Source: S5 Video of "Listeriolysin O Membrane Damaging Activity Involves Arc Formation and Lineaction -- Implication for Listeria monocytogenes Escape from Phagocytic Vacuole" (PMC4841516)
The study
The authors use high-speed atomic force microscopy (HS-AFM) to film purified listeriolysin-O (LLO), a cholesterol-dependent toxin of Listeria monocytogenes, on model membranes, and test how cholesterol and pH affect what it does.

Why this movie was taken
It is one of four close-up movies following single LLO assemblies and the membrane around them. There are no cells and no fluorescence. A DOPC/cholesterol bilayer lies on mica in pH 5.6 buffer (20 mM MES, 100 mM NaCl, 1 mM EDTA) with 500 nM LLO, at room temperature. The cholesterol fraction is not stated for this movie; 20 mol% is likely. Colour is surface height: dark brown is low, yellow to white is high, full scale 13 nm. LLO stands above the membrane surface. Single panel, 150 nm wide (about 1.6 nm per pixel), 1 s per image; 176 frames, no printed clock. Horizontal streaks may come from line-by-line scanning; the green strip at the right edge is not explained.

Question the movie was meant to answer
Do the LLO assemblies and the surrounding bilayer change over time, and if so where and how fast?

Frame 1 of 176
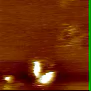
Listeriolysin-O is secreted by *Listeria* as a soluble monomer, and acidic pH like the 5.6 used here favours its activity in the phagosome, from which it helps the bacterium escape. From other work on this toxin family, the tip domain binds membrane cholesterol, monomers join side by side into arcs or rings, and each subunit then drops from about 11 to 7 nm above the bilayer and unfolds two hairpins into a β-barrel wall. Incomplete arcs can also perforate membranes, with lipid forming the remaining edge (PMC4381977). Here only toxin, DOPC and cholesterol are present, so any change must come from protein and lipid, with no cell to repair the damage.

At the start, LLO has already assembled: two tall, elongated bodies, each roughly 25–30 nm long, meet at an angle, probably two short arcs touching or one bent oligomer. A smaller protein particle lies apart from them. Most of the bilayer is smooth, but a low, grainy patch 35–40 nm across flickers away from the assemblies. In the study's wide-field movie at 20 mol% cholesterol, grainy areas bordered by tall LLO replace the smooth bilayer while lying at about its height, so this patch may already be a small bilayer defect crowded with mobile toxin. The low band flanking the arcs could be thinned bilayer, though line-by-line levelling beside tall objects produces the same band. Height saturation leaves prepore or inserted pore undecided for the arcs.

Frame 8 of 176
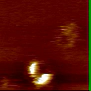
The two LLO assemblies hold together as protein bodies over these seven seconds, while the link between them looks weak. Both shift a few nanometres the same way, so stage drift or joint sliding explains their movement better than independent diffusion. Where they meet, the tall ridge thins, is bridged again, then breaks into low, streaky material. This slightly favours two abutting arcs over one continuous oligomer, though one ragged scan cannot prove separation.

The small neighbouring particle behaves differently: it loses most of its height over about two seconds, from at least 7 nm to under 3 nm above the bilayer, and leaves a low, flickering trace. A small oligomer could have dropped into the bilayer, partly desorbed or been swept off by the tip. The lasting trace leans toward the first, because in this study's movie of the prepore-to-pore transition tall LLO likewise gives way to low, flickering material.

The grainy patch stays in place, at times showing a lower centre inside a rim about 35–40 nm across. Its persistence argues against a passing disturbance and fits a lasting defect edge with loosely held toxin. The surrounding bilayer shows no spreading damage, since its overall level only flickers between scans.

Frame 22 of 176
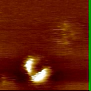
The two LLO assemblies stay paired over these 14 seconds, with no clear growth, ring closure or separation. The material between their ends appears high, then low, then high again, and a low bridge usually remains even when the tall ridge breaks. This tempers the earlier lean toward two separate arcs: two abutting ends or one oligomer with a mobile or poorly resolved joint would both fit. Both bodies move together by roughly 7–9 nm, and the faint patch shifts the same way, which points to stage drift.

Weak material comes and goes near the upper arc's free end, but too briefly to count as added subunits; loosely bound toxin or a fluctuating lipid edge could produce it. The concave side is no lower than the band outside, so an open pore is still unproven.

The faint patch keeps changing its internal outline without settling into a tall arc, consistent with mobile toxin or disturbed lipid. A low mound near the field's edge also persists, so some surface material remains there.

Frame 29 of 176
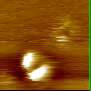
The upper LLO arc begins to retreat at the end facing its neighbour. Its tall core is about 25 nm long at the start, is down to 17–20 nm three to four seconds later, and recovers only partly, while the gap to the lower arc widens from 2–5 nm to about 10 nm. The joint is therefore failing, which favours two separate arcs, or one oligomer losing its middle subunits, over a stable bent oligomer. The loss is not yet steady: a ragged link of intermediate height spans the gap again in the scan before last, so subunits there may be dropping, leaving and returning, or making uneven tip contact.

The lower arc keeps its length. A tall spur on its free end lasts one scan, so it does not show growth. The final broadening accompanies a field-wide height rise and is not oligomer growth.

The grainy patch twice resolves into a broken ring about 35–40 nm across, matching reported LLO rings of about 35 nm (PMC5381700). Its rim is far lower than the arcs, so it may be a lipid edge or low toxin around a defect; the final bright streaks could be toxin visiting the rim or a scanning disturbance.

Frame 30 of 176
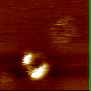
The two LLO assemblies stay in place over this second and show no convincing loss of subunits. Both look slimmer, but the whole field, bilayer included, drops in level at the same time, so less of each protein body saturates the height scale. This reverses the rise in the last scan and supports reading that broadening as a levelling effect.

With less saturation, low material still links the facing ends, and a faint, curved trace runs from the upper arc's free end toward the lower arc's. Together they loosely outline a ring about 45 nm across, possibly two arcs sharing a lipid edge or holding mobile toxin between them, though one scan cannot show closure. The enclosed floor is no lower than the bilayer outside, so a pore remains unproven.

In the faint patch, the tall streaks on the rim are gone while weak, broken material persists, which fits brief toxin visits or tip disturbance better than stable oligomer growth.

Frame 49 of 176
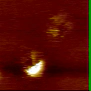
One LLO assembly is lost from this spot while its neighbour stays. The upper arc is down to a 17–20 nm stub for most of the first six seconds, its tall core eroded at the joint. It is half gone in the next scan and absent in the one after, so the final collapse takes one to two seconds, and it does not return. The lower arc keeps its 30 nm length and outline, apart from shared drift.

Low, grainy, flickering material appears in the place of the lost half within the same scan and stays, sometimes as a broken ring meeting the lower arc. In this study's movie of the prepore-to-pore transition, tall LLO arcs shorten and collapse piece by piece into the same kind of low, flickering remnant, so insertion with local loss of bilayer is the leading explanation. The remnant stands only 1–3 nm high, below the roughly 7 nm reported for inserted LLO (PMC5381700), so mobile subunits, partial desorption or tip removal may also contribute.

The streaky column at the end has lasted only one scan, so it is not yet growth. The grainy patch now resembles this remnant closely, and may mark where an earlier assembly collapsed; it is slightly wider than at the start, about 40 nm. The low band beside the lost arc fades with it, favouring levelling over thinned bilayer there.

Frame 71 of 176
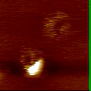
The remaining LLO arc is stable over these 22 seconds: it neither grows, closes into a ring nor visibly sheds its tall core, and the lost arc is not replaced. The column on its concave side is gone within four seconds, so it was not growth. A ragged fringe at one arc end fluctuates, consistent with weakly held toxin or uneven tip contact.

Low, broken material repeatedly completes an outline about 40–45 nm across, with the tall arc forming one side. Its recurrence makes a persistent structure more likely than chance streaks. A protein arc lining one side of a lipid edge would fit, as proposed for incomplete arcs of this toxin family, as would collapsed toxin left by the lost assembly.

The separate patch also recurs as a broken ring about 40–45 nm across, its rim gaps shifting between scans. Neither centre is convincingly lower than the surrounding bilayer. That does not rule out an opening, since mobile toxin can fill a defect to bilayer height, but it does not prove one. Neither outline expands.

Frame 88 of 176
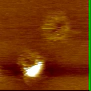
The remaining LLO arc neither gains nor loses lasting material over these 17 seconds, so its tall core behaves as a stable oligomer. Its final broadening comes with a rise in level across the field, and the tall patch at its inner end has lasted only one scan, so neither is growth. Faint material comes and goes outside its other end, possibly loosely held toxin.

On the concave side, the low outline fades and returns but keeps meeting the arc's two ends. That favours a lasting structure attached to the arc, such as a lipid edge or collapsed toxin, over unrelated surface material.

The separate ring is more complete late in the interval, with its centre level with the adjacent bilayer or lower by only about 0.1–0.2 nm. That is no larger than the bilayer's own unevenness and far less than a bilayer's thickness, so it says little about an opening, which mobile toxin could hide. The ring is starting to spread slightly, by a few nanometres in diameter, mostly on its side nearer the arc, as a defect with a growing edge would.

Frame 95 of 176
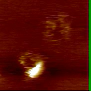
The remaining LLO arc keeps its length and curvature over these seven seconds, so its tall core still holds together. It looks slimmer only because the whole field drops in level about two seconds in, which leaves less of the protein saturated. The tall patch at its inner end does not last, confirming that it was not added subunits.

Against the lower background, the broken outline on the arc's concave side stands out in nearly every scan and still meets both arc ends, while its brighter points move from one second to the next. A persistent boundary with mobile contents fits best: probably toxin shifting along it, or a lipid edge fluctuating faster than the scan can follow.

The separate ring also stays in place while its rim gaps rearrange, though the rim farthest from the arc is beginning to stand higher, at about 2.5 nm above the bilayer on average. Its centre lies about level with the bilayer outside, which neither shows nor excludes an opening. Neither outline spreads measurably in this short time.

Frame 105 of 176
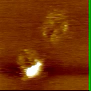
The remaining LLO arc stays intact over these ten seconds, neither extending nor visibly losing its tall core. The hooked tip at its inner end appears in the last scan only, as the whole field rises in level, so it is not added protein.

The low structures change mainly inside. The separate ring sometimes becomes a grainy disc about 45 nm across, with material over most of its centre; a second later the centre is emptier, and then a small, off-centre low spot shows instead. Its outer limit hardly moves, so a confined patch with mobile contents fits better than a clean, empty hole. Loosely held toxin moving within the patch would explain this, as would disturbed lipid shifting under the tip.

The outline on the arc's concave side breaks up and returns, and its interior is also partly filled by the end, leaving a small low area beside the arc. That would suit an opening lined by protein on one side, but it is too shallow and changeable to prove perforation.

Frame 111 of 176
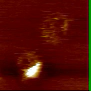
The remaining LLO arc persists unchanged over these six seconds, neither extending nor breaking up. Its hooked tip is gone in the next scan, as the whole field drops in level, which confirms that it was not added protein; the arc's slimmer look has the same cause.

The separate low patch keeps reorganising inside a fairly fixed limit. A clear diagonal gap fills with grainy material within a second, and the emptier area then lies mostly beside the rim farthest from the arc. That rim segment, nearly 3 nm high on average, returns in nearly every scan, while the rest breaks into single-line streaks. One part is therefore better anchored, perhaps slower toxin lining a steadier lipid edge, with the remaining material moving faster than one scan can follow.

The patch on the arc's concave side also fills and partly empties from scan to scan. The gaps in both patches lie close to the level of the surrounding bilayer. Mobile toxin could hide an opening there, so perforation is neither shown nor excluded, and neither patch shows lasting expansion in this interval.

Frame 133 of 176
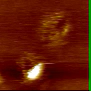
The separate patch enlarges over these 22 seconds. Its long dimension grows from about 50 to 57 nm, most clearly 10–15 seconds in, while its width rises from about 45 to just under 50 nm. The far rim hardly moves relative to the arc and stands about 3 nm above the bilayer, so the patch spreads mainly along its length and toward the arc. A bilayer defect with one edge held by slower toxin and the other edges free to retreat would fit, as in the study's wide-field movie, where grainy areas edged by LLO replace smooth bilayer. Loosely held toxin spreading over intact lipid is less likely but not excluded.

Inside, the patch keeps exchanging material every second. In the last seven seconds or so an emptier area, roughly 10–15 nm across, stays beside the steadier rim. It looks slightly lower than the bilayer outside, but only by a few tenths of a nanometre, so it cannot prove a clean opening.

The remaining LLO arc holds its tall core and 30–33 nm length. Its inner end looks split about four seconds in but is whole again three seconds later, so this was weak tip contact or a loosely held subunit, not breakage. The low patch on its concave side persists without spreading.

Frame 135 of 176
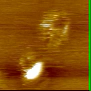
The remaining LLO arc holds together over these two seconds without growing: its inner end looks notched for one scan and is whole in the next, and its broader look comes with a rise in level across the whole field, bilayer included.

The separate patch supports the idea of one steadier edge with mobile material around it. The rim segment farthest from the arc appears in all three scans, and the emptier area stays beside it, first bordered by a more complete rim and then, in the last scan, looking nearer 20 nm across. On the opposite side, tall streaks span only a few scan lines, so something was there for probably tens of milliseconds. Toxin briefly visiting that edge would fit, as would the tip catching or dragging loose material. The gap lies level with or only slightly below the outside bilayer, so it is no clean hole, though a defect filled with mobile toxin would look the same.

On the arc's concave side, the low outline breaks into scattered points but does not spread.

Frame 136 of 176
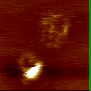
The remaining LLO arc shows no convincing loss of subunits over this second. It looks slimmer because the whole field drops in level, bilayer included, leaving less of the protein saturated. The notch near the end closer to the separate patch, and the shorter prongs at the other end, are within the arc's usual flicker.

With the lower background, the scattered points on the arc's concave side again join into a faint, broken outline meeting both arc ends, around a low spot roughly 10 nm across. Its return suggests that a boundary persists while its contents move, either loosely held toxin or a fluctuating lipid edge.

In the separate patch, the tall streaks are gone, as expected for brief toxin visits or tip-dragged material, not stable assembly. The rim segment farthest from the arc remains, supporting a steadier edge there, while the gap beside it looks narrower. Both gaps lie about level with the bilayer outside, which neither shows nor excludes an opening filled with mobile toxin.

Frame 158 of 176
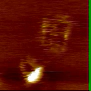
The separate low patch keeps enlarging. Its long dimension goes from roughly 55 to just over 60 nm about 11 seconds in and stays there, while its width remains near 50 nm. The edge nearest the arc moves with the shared drift of about 7 nm, but the opposite edge does not, so drift alone does not explain the lengthening. Continued retreat of a bilayer edge would fit, with toxin filling the exposed area, as would loosely held toxin spreading over lipid; the ragged boundary leaves the exact step uncertain. The rim segment farthest from the arc persists, averaging over 3 nm above the bilayer, as gaps shift beside it, consistent with a steadier edge around mobile contents.

The remaining LLO arc keeps its tall core without growing. On its concave side, the low outline still meets both ends around a gap that fills and reopens, so this boundary lasts without clearly spreading. Neither structure's gaps are convincingly deeper than the bilayer outside, which leaves a clean pore unproven but is compatible with a toxin-filled defect.

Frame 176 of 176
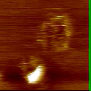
The separate low patch keeps its larger size over these 18 seconds, slightly over 60 nm long and about 50–55 nm wide, after growing gradually over the movie from 35–40 nm. Its steadier rim, farthest from the arc, lengthens from roughly 17 nm to 30–35 nm within about six seconds and stays long even when the field level drops. More toxin lining that side could explain this, as could a better-anchored lipid edge; the opposite side stays broken and mobile. The interior empties to scattered points, then refills with streaks, about level with the bilayer outside.

The LLO arc ends intact and ungrown; its slimmer spell follows the field level and reverses. In those darkest scans it still saturates the scale at about 9 nm above the bilayer. If the scale is linear, that is closer to the 10–12 nm of a prepore than to the 7 nm of an inserted pore, so this arc has probably not dropped. At its inner end, a smooth low mass about 15 nm across recurs, probably a slower part of the concave-side boundary.

In this movie, then, one tall arc shortened and collapsed into low, flickering material while its neighbour stayed tall, and a separate grainy patch grew roughly two- to threefold in area. The likeliest reading is insertion followed by a spreading bilayer defect, but no clean, empty hole was resolved.

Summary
Listeriolysin-O binds membrane cholesterol and assembles into arcs or rings. In related toxins these drop from about 11 to 7 nm and insert a β-barrel wall, and incomplete arcs can line a lipid-edged opening (PMC4381977). Here assembly had already happened: two tall arcs and a small particle sat on the bilayer, beside a low, grainy patch 35–40 nm across. The particle lost most of its height in about 2 s. The upper arc eroded at the joint from about 25 to 17 nm over the first 35 s, with brief recoveries, then collapsed within 1–2 s at about 36–37 s. Low, flickering material took its place and repeatedly formed a 40–45 nm outline meeting the surviving arc, which stayed tall and about 30 nm long to the end. The separate patch rearranged every second and grew gradually, mostly after about 75 s, to just over 60 nm long, while its far rim stayed put, rose to about 3 nm and finally lengthened. Collapse of LLO into the membrane, followed by a spreading bilayer defect filled with mobile toxin, explains this best, but no clean, empty pore was resolved.

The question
Yes: the assemblies change, and probably the bilayer beside them does too. One arc shortens over about 35 s and its remnant collapses within 1–2 s (stub in frame 36, half in 37, gone in 38), while its neighbour keeps its tall core through frame 176. The low structures beside the arc and in the separate patch rearrange between 1 s scans, so their true rate may be higher (frames 95, 133). The patch grows roughly two- to threefold in area, at about 15 nm² per second in the second half (frames 71, 133, 176). In the study's wide-field movie at 20 mol% cholesterol, grainy areas of this kind, edged by LLO and at about bilayer height, replace the smooth bilayer. The patch is therefore probably a growing defect; its level floor neither proves nor excludes a hole. Elsewhere the bilayer stays smooth.

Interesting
1. The collapsed arc leaves a low, grainy remnant that meets the surviving arc (frames 38, 95). The study's prepore-to-pore movie shows the same outcome. Its recurrence is certain; that it is an opened membrane is likely. Its height, 1–3 nm, is below the 7 nm reported for inserted LLO (PMC5381700), which is unexplained. Height profiles on an unsaturated scale, with free toxin washed out, would help.

2. Two arcs side by side have different fates. The survivor stands at least about 9 nm above the bilayer, closer to a prepore, so the lost arc may be the one that inserted. Tip removal remains possible. Disulphide-locked, insertion-blocked toxin, filmed at several tip forces, would test this.

3. The patch grows along its length and toward the arc while its far rim is fixed, gets higher and then lengthens (frames 95, 133, 176). Toxin may be lining and stabilising that edge, or the lipid edge may be anchored to the mica. I am fairly sure of the asymmetry, less of its cause, since scanning could contribute. Rotating the scan direction, faster line scans and toxin-free bilayers would separate these.

